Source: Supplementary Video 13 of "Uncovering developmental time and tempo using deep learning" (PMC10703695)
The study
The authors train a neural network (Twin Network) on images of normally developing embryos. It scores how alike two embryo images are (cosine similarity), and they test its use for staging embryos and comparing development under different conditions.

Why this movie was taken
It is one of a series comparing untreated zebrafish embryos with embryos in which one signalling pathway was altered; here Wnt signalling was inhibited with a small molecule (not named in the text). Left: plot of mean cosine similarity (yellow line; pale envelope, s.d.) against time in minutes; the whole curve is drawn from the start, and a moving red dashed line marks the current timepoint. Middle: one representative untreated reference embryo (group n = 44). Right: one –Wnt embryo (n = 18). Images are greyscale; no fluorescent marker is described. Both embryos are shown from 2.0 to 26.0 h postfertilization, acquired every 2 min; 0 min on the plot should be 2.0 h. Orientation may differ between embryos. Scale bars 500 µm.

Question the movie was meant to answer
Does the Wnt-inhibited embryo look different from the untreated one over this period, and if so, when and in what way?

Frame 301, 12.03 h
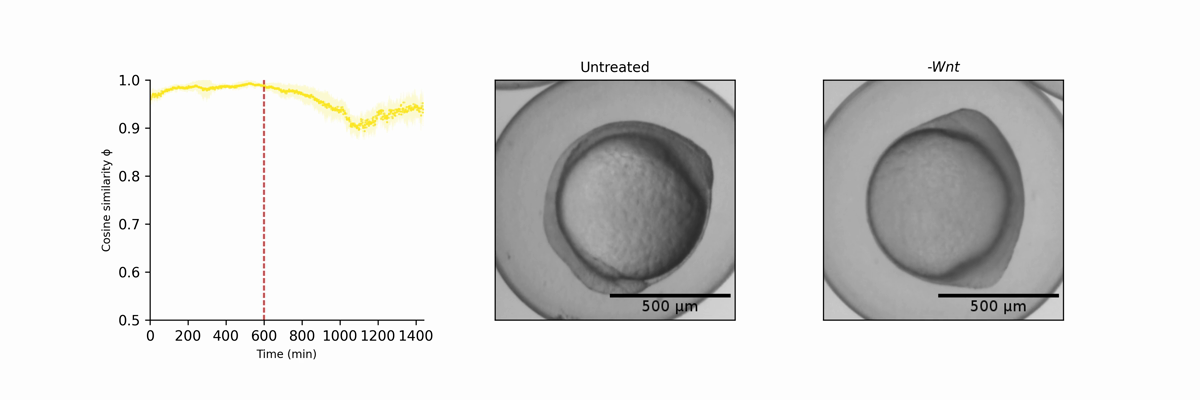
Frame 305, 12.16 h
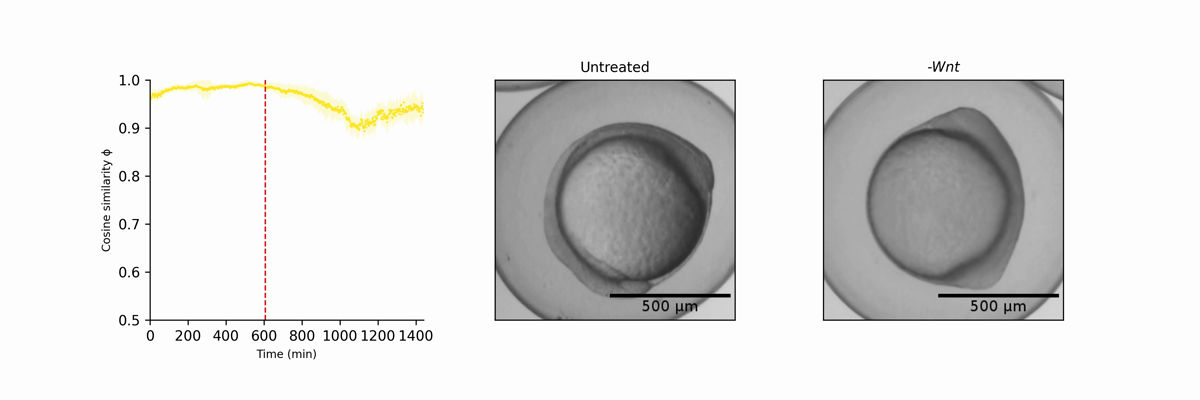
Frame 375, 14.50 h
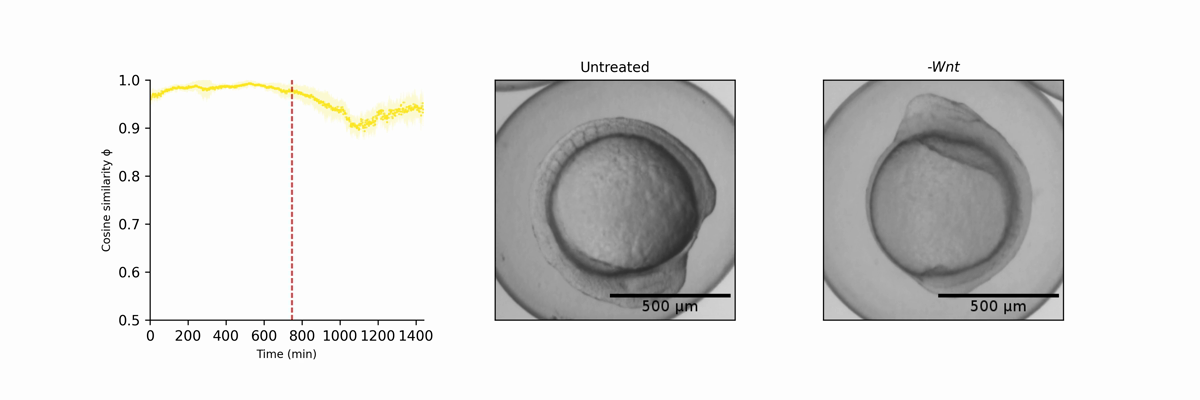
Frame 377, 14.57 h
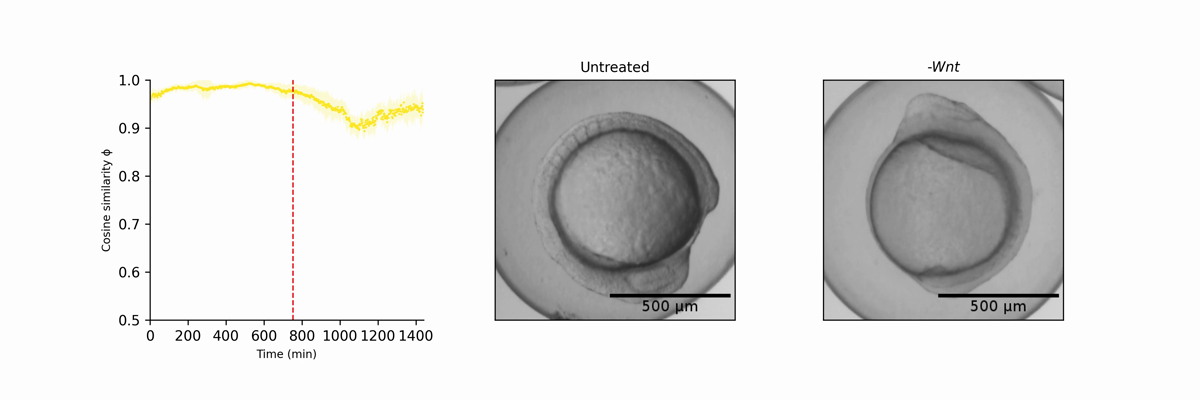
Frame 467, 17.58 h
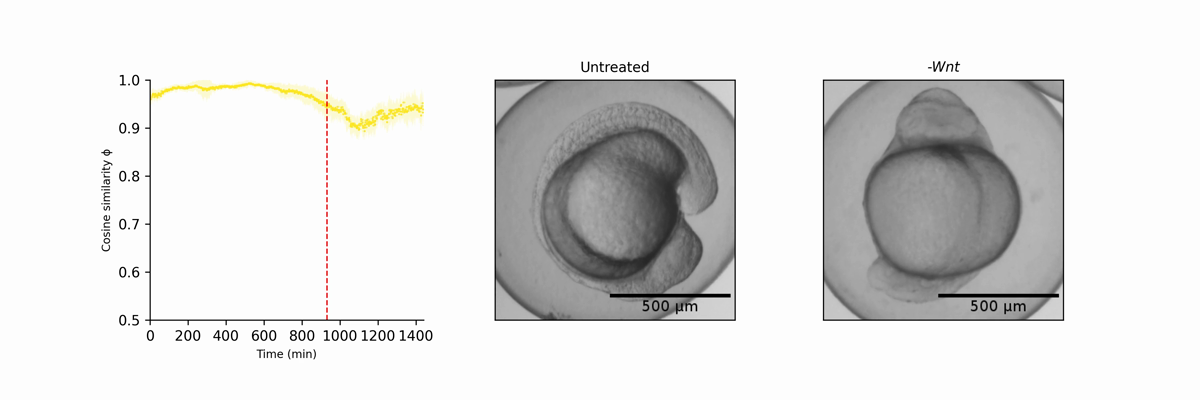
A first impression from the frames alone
Inhibited embryo seems late at its posterior end but nearly on time at its head. The –Wnt head stands up as a tall, clear mass by about 13 h, when the untreated head is also emerging. A clear membrane-bounded space between head and yolk can be seen in the –Wnt embryo by about 21.9 h and in the untreated embryo by about 22.6 h. Tail overhang (17 versus 15 h) and yolk extension (about 21 versus 19 h) run roughly two hours late. A whole-embryo slowdown should delay both ends alike, so this argues for a regional, posterior change of tempo and against the general lag left open in the summary. In other zebrafish work, Wnt maintains tailbud progenitors, which fits. One similarity score per image would average these two clocks.

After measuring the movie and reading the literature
Wnt-blocked fish embryo: late tail, unclear head timing
In one zebrafish embryo with blocked Wnt signalling the tail and yolk extension appear one to two hours later than in one untreated embryo, but the claim that the head keeps time is not supported, because its early bulge is also late at most thresholds and its other landmarks change with viewing angle.

The deciding test, staging head and tail in all 18 Wnt-inhibited embryos in matched side view, could not be run: the movies hold one such embryo and one reference. All timing below is 1 against 1.

The first reader saw a tail about two hours late and a head nearly on time, and proposed a slower clock for the posterior body only. The late tail is there. It bulges off the yolk at about 16.4-17 h against 15-15.7 h, and the yolk extension appears at about 19.0-19.7 h against 17.4-17.7 h.

The punctual head is not supported. The first bulge of the outline is late by 0.7-0.9 h at the head and 0.5-0.7 h at the tail, at 3 of 4 thresholds. The fourth threshold goes the other way: there the inhibited head leads by 1.2 h. I put that down to the reference head lying low on the yolk, but this is inferred. The clear space between head and yolk becomes plain at 21.5-21.7 h, as the embryo swings to a side view, with its two largest image changes at frames 583 and 585. It cannot serve as a clock.

The controls cut both ways. A drug-free embryo slowed by cold also shows a clear standing head by 13 h with a late tail and yolk extension, so that picture does not rule out a general slowdown. Yet its first bulge was only 0.1-0.4 h late, so the early bulge says little about overall rate. The inhibited tail falls within the range of the four untreated embryos of Video 1, but its yolk extension is later than in the 15 surviving siblings of Video 4.

The source paper does not treat head and tail separately. Fig. 4i, the plot of this experiment, shows a group barely separable from untreated. EmbryoNet, sharing the data accession, describes Wnt loss as enlarged heads and shortened tails, and Wnt8 knock-down expands the fore- and midbrain domain.

I favour, at about 60%, a mild lag at both ends plus this known shape, seen from a changing angle. An age or batch offset is about 20%, and posterior-specific slowing about 15%. What is seen is a late tail in one embryo; any change of rate, and its cause, is untested.

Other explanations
(a) Posterior-specific slowing (the reader's reading), about 15%. For: yolk-extension lag exceeds the early lag; later than all 15 siblings in Video 4; threshold 0.15. Against: head late at 3 of 4 thresholds; late head landmarks hidden by view; a smaller tail crosses an overhang threshold late without any change of rate.
(b) Age, temperature or batch offset as the sole cause of the timing, about 20%. For: captions allow 1.5-2 hpf starts; within the Video 1 range. Against: does not account for the head shape; outside the Video 4 range for yolk extension.
(c) Drug-induced swelling around the heart making the clear space early, about 5% as main account. Fits the image; no marker tests it.

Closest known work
Nearest, opened in part: PMC10250202 (EmbryoNet). Same data DOI (10.48606/15) and the same kind of -Wnt embryo, with inhibitor from the 4-cell stage; states enlarged heads and shortened tails. Same: head and tail form. Differs: passages read give no separate timing of the ends; its -Wnt movie could not be viewed here. What is left as new: only an unproven, single-embryo timing difference.
PMC2674439 (opened in part): wnt8 knock-down expands the otx2 domain backwards. Same: more anterior tissue. Differs: gene expression, not timing.
PMC6240315, PMC7843932, PMC12157472: search openings only, not opened; tailbud progenitor background. One search for head-tail asynchrony gave no match.

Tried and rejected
Silhouette timing in Video 1's four embryos: outline failed, embryos off-centre, so there is no measured untreated spread for the 11 h bulge; visual staging used for tails. The 28.5 C outline was wrong. Untreated silhouette ragged after about 13 h; only 10-12 h used. FGF and Shh embryos too deformed to stage. Somite counts not possible in the -Wnt view. An earlier draft said the swing held the three largest image changes; it holds the two largest.

